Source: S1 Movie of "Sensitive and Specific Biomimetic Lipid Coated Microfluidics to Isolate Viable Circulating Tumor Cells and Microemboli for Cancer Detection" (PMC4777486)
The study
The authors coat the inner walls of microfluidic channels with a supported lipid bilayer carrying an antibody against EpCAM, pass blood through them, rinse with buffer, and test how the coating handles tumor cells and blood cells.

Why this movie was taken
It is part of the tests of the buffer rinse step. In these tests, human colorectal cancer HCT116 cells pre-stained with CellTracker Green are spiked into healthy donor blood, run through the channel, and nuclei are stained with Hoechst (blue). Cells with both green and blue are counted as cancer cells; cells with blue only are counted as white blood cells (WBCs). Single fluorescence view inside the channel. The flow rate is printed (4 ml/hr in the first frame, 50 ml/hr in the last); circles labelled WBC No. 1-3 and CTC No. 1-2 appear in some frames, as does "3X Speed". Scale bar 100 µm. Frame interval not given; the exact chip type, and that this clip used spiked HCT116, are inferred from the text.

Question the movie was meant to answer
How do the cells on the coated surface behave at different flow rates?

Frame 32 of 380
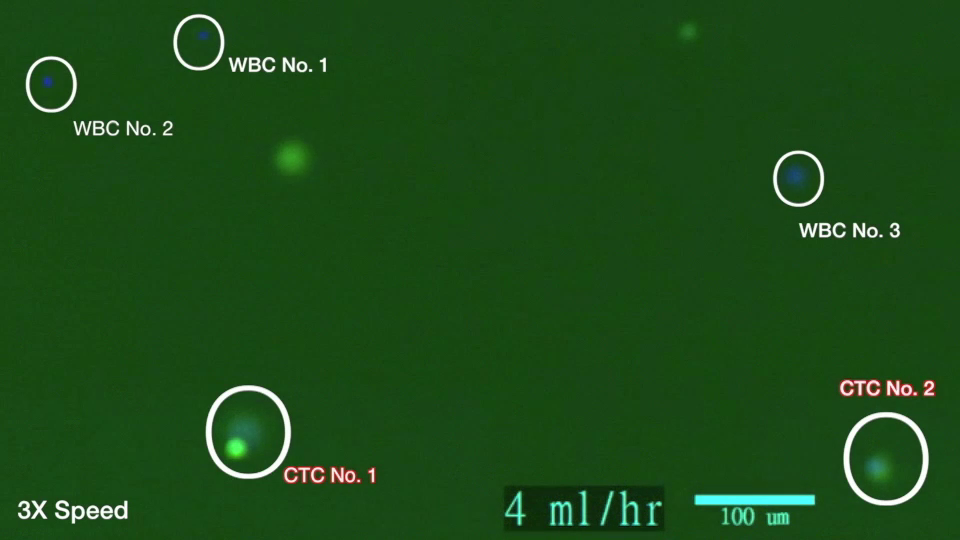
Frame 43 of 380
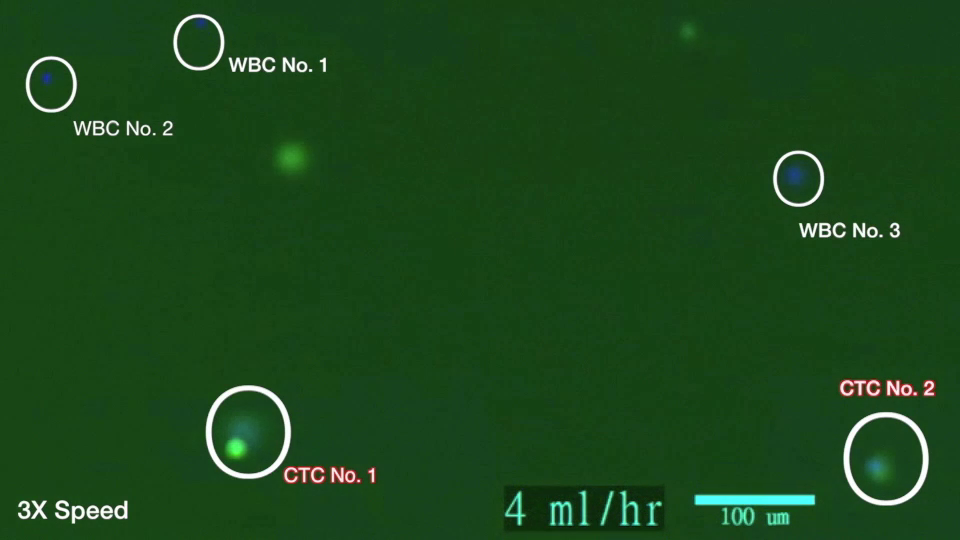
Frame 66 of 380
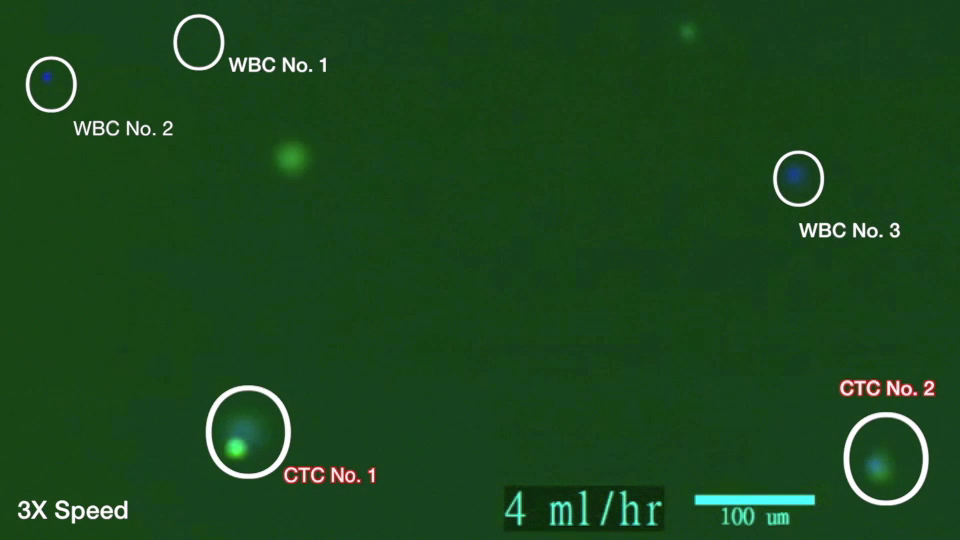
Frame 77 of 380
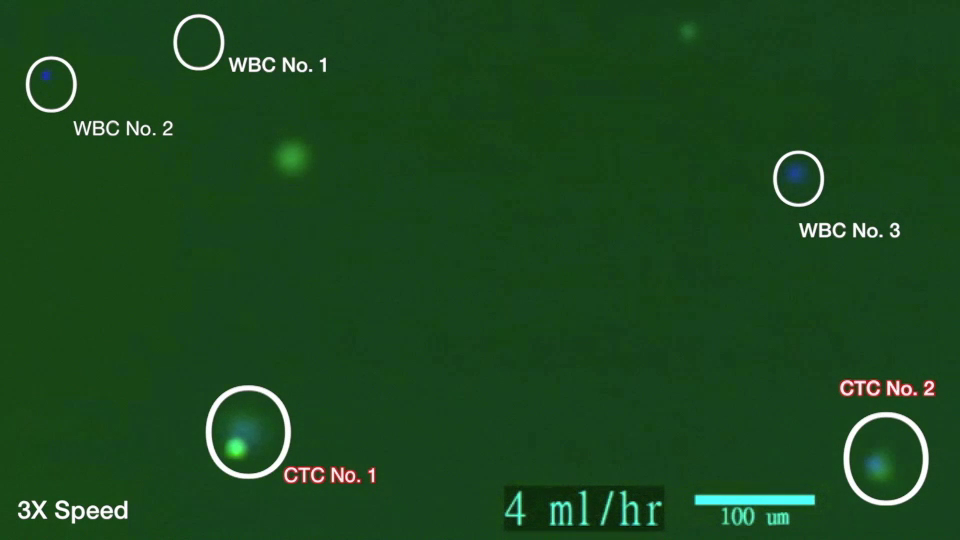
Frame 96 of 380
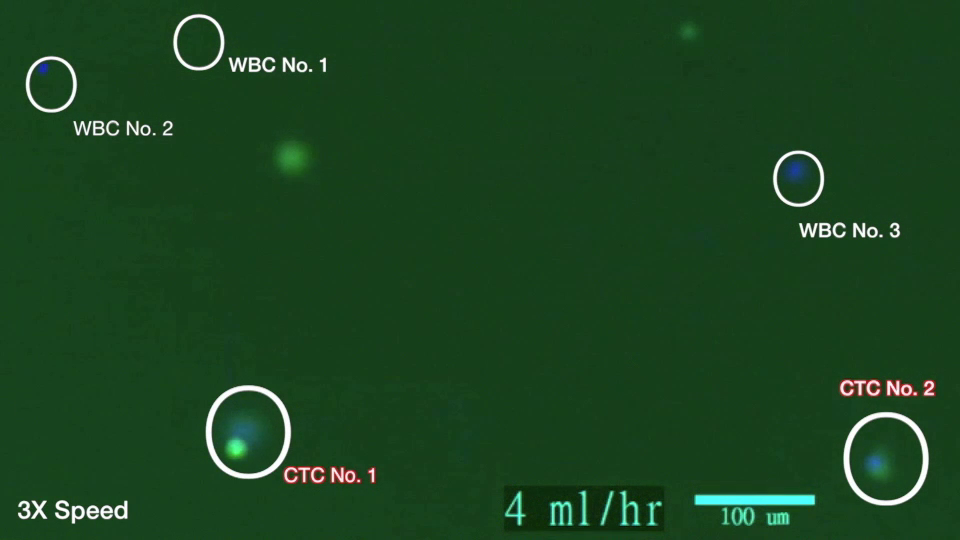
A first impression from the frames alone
Leukocytes leave by creep, pause and sudden slip at unchanged flow, so time on the wall matters as well as flow rate. Seen: WBC No. 1 creeps, then leaves abruptly near frame 53. WBC No. 2 pauses, slips about 12 µm in one step, stops, and jumps to the field edge near frame 123, with 4 ml/hr printed throughout. Known: bonds under force rupture stochastically. Inference: few nonspecific contacts break and re-form on the lipid, and the cell goes when the last ones fail together. Release would then be a lifetime process with no single threshold flow, so a long gentle rinse might purify about as well as a strong one.

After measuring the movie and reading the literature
White cells slip, then exit without flow jumps
Three white blood cells on a lipid-coated channel crept, slipped and washed away at different times; none of the three exits matched a visible jump in flow, but the printed flow rate lagged the real flow and some earlier slips did go with flow-like bumps.

The first reader proposed that leukocytes leave the lipid-coated wall after a random waiting time at fixed flow. The deciding tests, a flow record at the chip and survival curves from many cells on fluid and gelled bilayers, cannot be run on this movie. The motion is real; the fixed flow is not shown.

All three labelled leukocytes creep, step and leave. WBC1 slips 9-10 µm at frame 40, rests, and exits at frame 53. WBC2 steps several times, up to 10-11 µm at frame 97, and reaches the field edge at frame 123. WBC3 exits at frame 201. Each step is one camera interval, about 3.3 file frames.

The printed rate is not the rate at the chip. All three leukocytes are still until frame 17 and then move together. After each of three label changes, a tumour cell and a green cell stay still for 5-13 refreshes before shifting downstream; at two changes they first recoil upstream. Flow probably dropped and restarted between segments.

I then used the cells that stayed as a gauge. It registers the true start at frame 17 (Z 4.7). Neither exit in the 4 ml/hr clip has a gauge step (ranks 24 and 31 of 34), and the exit at 201 has no consistent one, although the green cell's step there ranks 3 of 16. So 0 of 3 exits follows a clear flow jump. Against the first reader, slips at 40, 80 and 97 do coincide with gauge steps (ranks 4, 1, 2 of 34), while those at 100, 103 and 120 do not; over all six the link is weak (p 0.08). Subtracting a frame-shift reference leaves only the slip at 80 clearly linked. Small or brief pulses remain possible, and the gauge leans on WBC3, itself loosely held.

My reading is mixed: real flow start loads weak contacts, which yield in stages, sometimes helped by a flow rise, and finally fail at a different time in each cell. Bond rupture and re-formation are inferred, not seen. Different fixed adhesion strengths on a slow ramp would look much the same with three cells. The gentle-rinse advice is untested.

The paper plots only endpoint detachment against flow rate, with leukocyte removal near 70-75% from about 3 to 10 ml/h and 97% at 20, and gives no residence times; no supplement shows the rinse. The nearest paper opened shows time-dependent detachment at constant flow in Dictyostelium; tether-break jumps in neutrophils and slow settling of syringe-driven flow are also known. What is left is three single-cell tracks on an antibody-bilayer, and a caution about the flow label.

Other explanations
(a) Flow ramps or pulses trigger the departures (about 20%; likely true for some slips). For: shared start at 17; slips 40, 80, 97 with gauge steps; WBC3 and CTC2 drifting during 67-83. Against: 0 of 3 exits and 3 of 6 slips have a gauge step.
(b) Fixed adhesion strengths that differ between cells, thresholds crossed on a slow ramp (about 30%, overlaps a). For: Fig 2C is graded, WBC detachment about 6, 43, 72, 68, 75, 97% at roughly 1, 2, 3, 4, 10, 20 ml/h (read off). Against: WBC3's late exit after the gauges flattened. Three cells cannot separate this from waiting times.
(c) Stage drift, compression or refresh (under 3% for the slips, which reach 11-13 px; the CTC1 dot stays within about 0.5 px in this clip). Sub-pixel frame shift may explain part of the gauge steps at 40 and 97, which weaken when the dot is subtracted. Refresh exaggerates suddenness.
(d) Collision by a passing cell (about 5%): streaks were detected at 57 and 113, none at 40, 80, 97 or 123.
(e) Active crawling (under 2%): all net motion is downstream and starts with flow.

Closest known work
Nearest opened: PMC11592243, Dictyostelium detachment at constant microfluidic flow is fast and then slows to a pseudo-plateau over 40 min; it cites tapered-channel work with lognormal thresholds and first-order kinetics. Same: release depends on time as well as stress. Differs, and what is left as new: leukocytes on an antibody-bilayer, tracked singly, but only three and without a flow record.
PMC8230032 (opened): review; neutrophils jump about 2 µm when a load-bearing tether breaks. Differs: selectin rolling; steps here are larger and unresolved in time.
PMC10673418 (opened): syringe-pump systems take seconds to hours to reach steady flow. PMC7231304 (opened): stepper-driven flow fluctuates, worse at low flow. Both fit the lag.
PMC7013535 (abstract): stochastic bond model in shear. PMC7922487 (abstract): single-bond rupture in a flow chamber.
PMC4777486 (source, opened): endpoint detachment only.

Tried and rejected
Stage drift as cause of the large slips: rejected (CTC1 dot). Threshold centroids for CTC1: rejected, jumped between dot and body; Gaussian fits used. WBC1 after frame 56 and WBC2 after 122 locked onto overlays; discarded. Flow speed from streak length: too few, unknown height. WBC1-WBC2 synchrony without the shared onset: weak (rank p 0.13; product p 0.02, driven by frame 40). 'All slips follow flow bumps': true for 3 of 6 slip intervals only; the p 0.0003 for the three chosen slips must be read beside p 0.08 for all six. WBC3's 11 px jump at 132 is at a label splice; not counted.

